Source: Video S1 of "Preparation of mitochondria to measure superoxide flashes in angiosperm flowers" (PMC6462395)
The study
The authors isolate crude mitochondria from small samples of petals and pistils of two non-transgenic plants, Magnolia denudata and Nelumbo nucifera (lotus), and image their superoxide signal and membrane potential with fluorescent dyes.

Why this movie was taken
It is the example recording of the superoxide dye. Isolated mitochondria, spun onto poly-L-lysine-coated glass, are loaded with 2.5 µM MitoSOX Red, an indicator of mitochondrial superoxide, with 5 mM succinate as respiratory substrate. The signal is shown in green here, although the dye is excited at 543 nm and collected at 560–620 nm. There is a single confocal field, at room temperature (24–26 °C). Boxes, yellow in the frames but called white in the caption, mark single mitochondria picked out by the authors. The species and tissue for this file are not stated. It has 100 frames of 512 × 512 pixels; typical recordings were taken at 50–60 frames per minute. No clock or scale bar is visible.

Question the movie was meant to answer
Does the MitoSOX signal of individual isolated mitochondria change during the recording, and if so how, and in which ones?

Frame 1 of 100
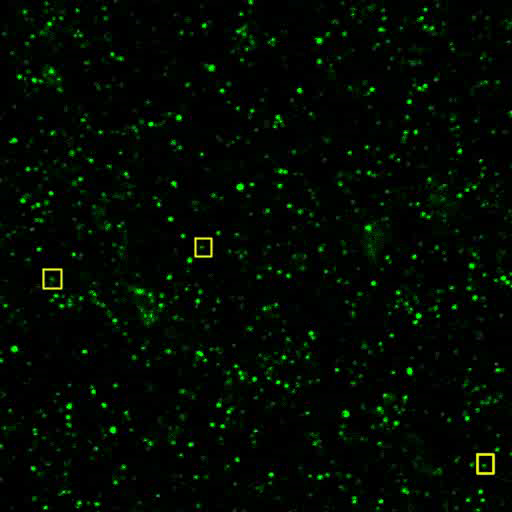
These are mitochondria taken out of petal or pistil cells and stuck to glass, so each organelle respires alone, without a cytosol or network to exchange with. Succinate feeds electrons through complex II into ubiquinone; from there they pass through complexes III and IV to oxygen, building the membrane potential, or in plants can bypass those pumps through alternative oxidase. Some electrons escape early and reduce oxygen to superoxide, which matrix superoxide dismutase normally removes.

MitoSOX, a cation drawn in by the membrane potential, fluoresces once oxidised, more strongly when bound to DNA. Because that oxidation is essentially irreversible, the signal reflects accumulated oxidation plus dye uptake and retention, and is not fully specific for superoxide. The experiment asks whether single mitochondria produce superoxide in discrete bursts.

At the start, the population is already loaded and uneven: hundreds of separate puncta range from bright to barely detectable, probably through differences in oxidation history, potential, size or focal depth. The hazy patches among them are probably clumps or membrane fragments, as expected in a crude preparation. The three boxed mitochondria are dim compared with many neighbours, leaving room for a rise, but one frame cannot show whether any organelle is changing.

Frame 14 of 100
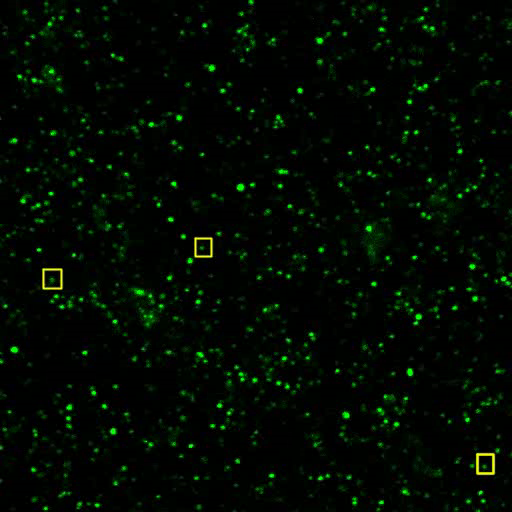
Over these 13 frames, roughly 13 to 16 seconds if this file was taken at the typical rate, the mitochondria hold a steady MitoSOX signal. The three boxed organelles show no rise larger than the frame-to-frame flicker, and their bright neighbours as a group neither climb nor fade. No flash is visible yet in the boxes.

Because MitoSOX oxidation is cumulative, a flat signal suggests that new oxidation is slow compared with what each mitochondrion had already built up. Superoxide dismutase may be keeping pace with electron leak, respiration may be weak, or little unoxidised dye may remain. Flatness does not prove that respiration is steady. The bright mitochondria also keep their dye, which argues against widespread rupture, but oxidised dye bound to mitochondrial DNA could stay behind after a partial loss of membrane potential, so potential is not reported here. The uneven loading persists as a stable difference between organelles, and this stretch serves as a baseline for any later change.

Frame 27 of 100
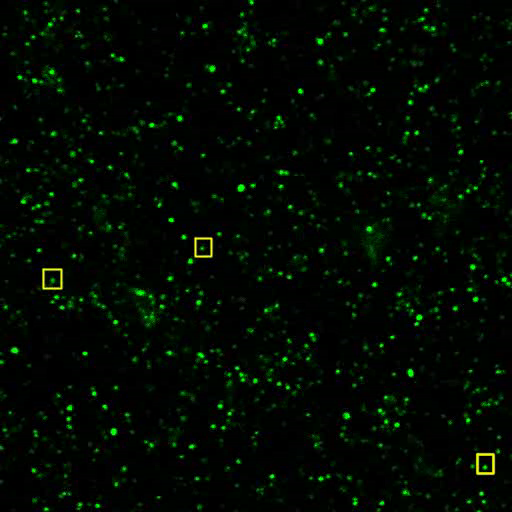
All three boxed mitochondria now flash: their MitoSOX signal climbs 40–60% above baseline, and not at the same moment. The leftmost starts first, rising mainly between frames 14 and 18; the lower-right one follows between frames 20 and 25. The central one steps up at frame 25 by a similar fraction, although the stored video refreshes there and may hide a slightly earlier onset. Similar mitochondria nearby hold their level on average, so this is neither a general rise in dye uptake nor a focus shift of the whole field. One unboxed organelle far below the leftmost box also nearly doubles, from about frame 18.

The simplest reading is a burst of superoxide in single organelles, with electron leak from the succinate-fed chain briefly exceeding what superoxide dismutase removes. In isolated mouse heart mitochondria on succinate, flashes of another probe rise in about 7 seconds by about 50% (PMC5503511). The leftmost and lower-right rises here are similar, about 4 to 6 seconds each at the typical rate. Extra dye entry, more dye binding to mitochondrial DNA, or one organelle tilting into focus could look alike.

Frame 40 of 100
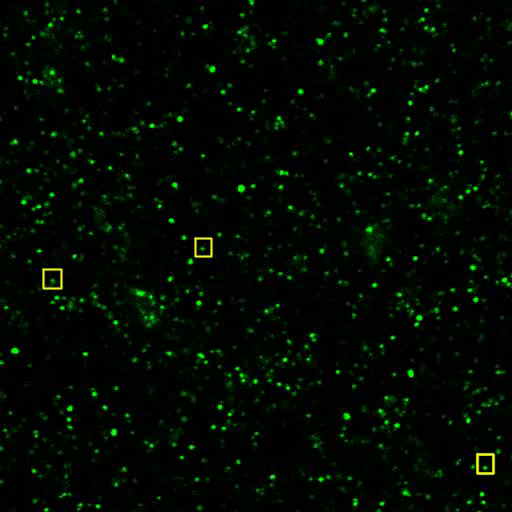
The flashes reach a plateau and then split into different courses. All three boxed mitochondria stay near their peak until frame 36. From frame 37 the leftmost loses about half of its gain, the lower-right one about a third to two fifths, and the central one hardly any. The first two drops appear in the same frame, where the stored video refreshes, so the real decline may have been more gradual. All three remain above their starting level, and most neighbours hold steady.

Because oxidised MitoSOX does not readily revert, a short burst of superoxide should leave a lasting step, and the central mitochondrion does just that. In mouse muscle too, MitoSOX kept rising where a reversible sensor flashed (PMC2946926). The partial falls need something more: dye leaving the matrix, perhaps during a brief loss of membrane potential, or bleaching, or a small tilt out of focus. Whole-field bleaching is unlikely because similar mitochondria keep their signal. The bursts have probably ended, since no boxed organelle climbs above the level it reached at the peak.

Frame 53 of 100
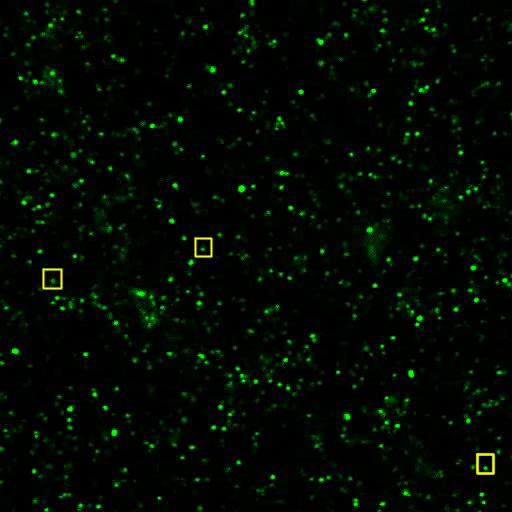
The boxed mitochondria settle at raised levels, up to about the midpoint of the recording, roughly 53 to 64 seconds at the typical rate. The leftmost sits about 20% above its starting signal, the lower-right about 40% and the central about 50%, and none shows a further sharp change. Most bright and faint neighbours keep their relative levels, and the hazy clumps show no sustained gain or loss. The unboxed organelle far below the leftmost box, which had nearly doubled, loses much of its gain during this stretch.

The persistence in the central and lower-right organelles is what a cumulative dye should leave after a burst of oxidation, and it argues against continuing dye loss or strong bleaching there. The fading of the unboxed one shows that the step is not always kept, so some mitochondria probably lose oxidised dye after a burst, or move slightly in depth. In isolated heart mitochondria, flashes occur at random (PMC5503511), so a quiet stretch in these few organelles would not be surprising.

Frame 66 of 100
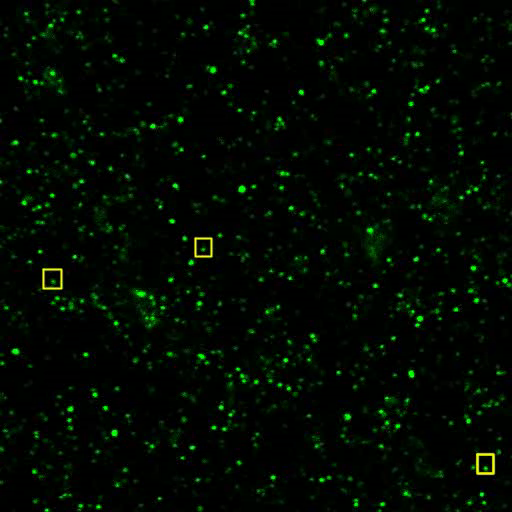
The boxed mitochondria keep the signal they gained, now about 65 to 78 seconds into the recording at the typical rate. The leftmost brightens again by about a tenth from frame 57, while the central and lower-right ones change little. A rise of that size lies within the spread of similar unboxed mitochondria over the same frames, so it may be a small second bout of oxidation or only fluctuation. Bright and faint neighbours largely keep their rank and relative positions. A few unboxed organelles differ: one some way above the right-hand hazy clump has climbed gradually since the start to nearly twice its initial signal, a slow accumulation rather than a flash.

In other systems, repeated laser exposure can photo-oxidise such dyes or provoke mitochondrial superoxide and depolarisation, which would make many organelles brighten or lose signal together. No such shared trend appears here, so light damage is probably minor so far. The changes confined to single mitochondria are therefore easier to attribute to those organelles themselves.

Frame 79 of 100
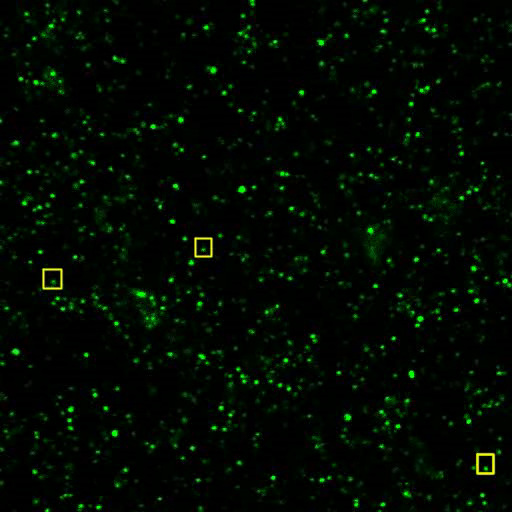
No new superoxide flash appears in the boxes, now about 78 to 94 seconds into the recording at the typical rate. The central and lower-right mitochondria stay about half again as bright as at the start, while the leftmost drifts down from its small second rise. Most neighbours keep their relative levels.

Because MitoSOX accumulates oxidation, even a slow, steady leak should eventually lift the signal if unoxidised dye remains, so the long plateaus suggest little net oxidation after the bursts. In plant mitochondria generally, alternative oxidase can take electrons from ubiquinol and limit the over-reduction that feeds superoxide. In lotus this oxidase is present in receptacle and petals and becomes more abundant when the flower heats itself (PMC9570085), so it may contribute here if these are lotus mitochondria, but the movie measures neither oxidase activity nor respiration. Dye exhaustion, or bleaching and loss balancing new oxidation, would look equally flat.

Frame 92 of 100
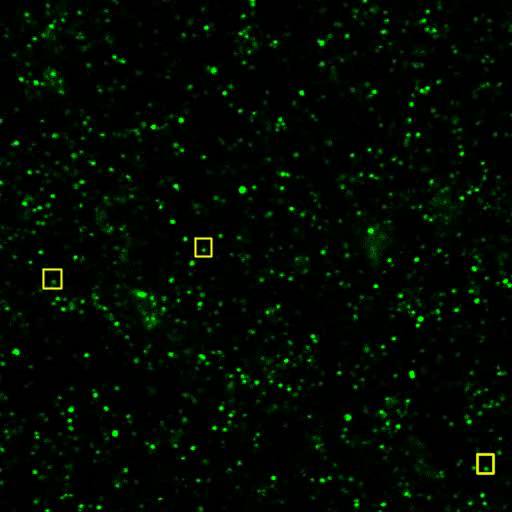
The boxed mitochondria differ in how well they keep their burst, now about 91 to 109 seconds into the recording at the typical rate. The central one still holds its full step, about half above the start. The lower-right one slips by roughly a tenth but remains well above baseline, and the leftmost falls to within about 15% of its starting signal. Their neighbours show no matching decline, and the clumps show no sustained gain.

Over the recording the leftmost organelle therefore behaves like a slow transient, and the central one like a lasting step. Oxidised dye that is free in the matrix would leave if membrane potential fell, whereas dye bound to mitochondrial DNA could stay, so different retention could give both courses. Plant mitochondria, like animal ones, can depolarise briefly one at a time, and such events have been seen together with bursts of reactive oxygen species (PMC8278022). A small change in depth of one organelle could also mimic a fall. Potential needs its own dye to settle this.

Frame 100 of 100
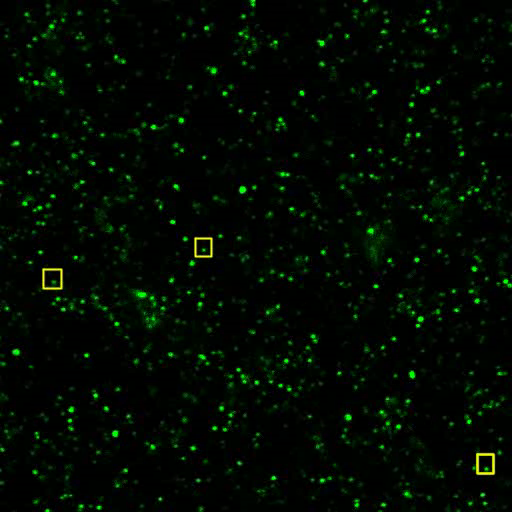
The boxed mitochondria end the recording, about 100 to 120 seconds in at the typical rate, still above where they began: the central by about half, the lower-right by about 40% and the leftmost by less than a fifth. The last frames add no late burst in the boxes.

To the question asked, the movie's answer is yes, in a small minority. All three boxed organelles brightened by about half between frames 14 and 27, one after another; the leftmost then lost most of its gain, while the other two kept most of theirs. Around them most mitochondria changed little, so the starting pattern of bright and faint largely survives. A few unboxed ones also flashed and faded, or climbed slowly throughout.

Brief bouts of superoxide production fit best, but the falls need dye loss or a change in depth as well. Without a control, such as an inhibitor that raises leak or a scavenger that removes superoxide, the movie cannot separate oxidation from dye uptake or binding, nor tell whether the quiet majority has well-buffered leak, weak respiration or exhausted dye.

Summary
Isolated flower mitochondria, supplied with succinate, can pass electrons from complex II through ubiquinone to oxygen. Electrons that escape early make superoxide, which superoxide dismutase normally removes. MitoSOX records oxidation cumulatively, so its signal also depends on dye uptake, retention and the dye still unoxidised, and it is not fully specific for superoxide.

The movie lasts about 100–120 seconds at the typical rate. Hundreds of mitochondria began unevenly loaded and largely kept their rank from bright to faint. After a flat baseline, all three boxed mitochondria brightened by about half: the leftmost from about frame 14, the lower-right from about frame 20 and the central by frame 25. They stayed near their peak to about frame 36. The leftmost then lost most of its gain, with a small second rise near frame 57; the lower-right kept about two thirds and the central nearly all. There was no general rise or widespread signal loss. Brief bursts of superoxide in single organelles fit best. Membrane potential was not measured here.

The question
Yes, the MitoSOX signal changes, in a small minority. Each boxed organelle rose by roughly 45–60% between frames 14 and 27, more than any similarly bright unboxed mitochondrion gained by frames 25–36. The displayed leftmost and lower-right rises took about 4 to 6 frames; the central one appears as a step at frame 25. The boxed organelles ended less than a fifth (leftmost), about 40% (lower-right) and about half (central) above their start. About 85% of clearly resolved unboxed mitochondria ended within 20% of their starting signal. A few others changed: one far below the leftmost box nearly doubled from frame 18 and had lost most of its gain by about frame 60, and one above the right-hand clump climbed gradually to about twice its starting signal. Because the stored video refreshes every 12 frames, the central rise at frame 25 and the falls at frame 37 may have been more gradual than they look.

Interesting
1. The boxed organelles brightened one after another, about 6 frames apart for the leftmost and lower-right, while nearby mitochondria on average did not. This argues against a whole-field focus or laser effect and suits independent bursts. In size and rise time they resemble flashes in isolated heart mitochondria on succinate (PMC5503511). Confidence is moderate, because a single organelle tilting in depth could look alike. Z-stacks, a superoxide-insensitive reference dye and a superoxide scavenger would test this.

2. The central mitochondrion kept its step, while the leftmost lost most of its gain. A lasting step is expected of an irreversibly oxidised dye; a fall is not, and could mean that unbound dye leaves during a brief depolarisation. This is a guess. Imaging MitoSOX with a spectrally separate potential dye in the same organelle would test it.

3. The uneven MitoSOX signal largely persists. This is clear, but its cause is uncertain: past oxidation, dye uptake, mitochondrial DNA content, size or depth. DNA alone can raise the fluorescence of oxidised MitoSOX about 20-fold (PMC6278870). A potential dye and a DNA stain, plus antimycin A and an uncoupler, could separate these. A MitoSOX rise with antimycin would also show that usable dye remains in the quiet majority.

4. Hazy patches retain a steady, diffuse signal alongside the discrete mitochondria. They could be clumped organelles or, as a guess, fragments containing nuclear DNA. DNA and inner-membrane markers, nuclease treatment or gradient-purified mitochondria would test this.

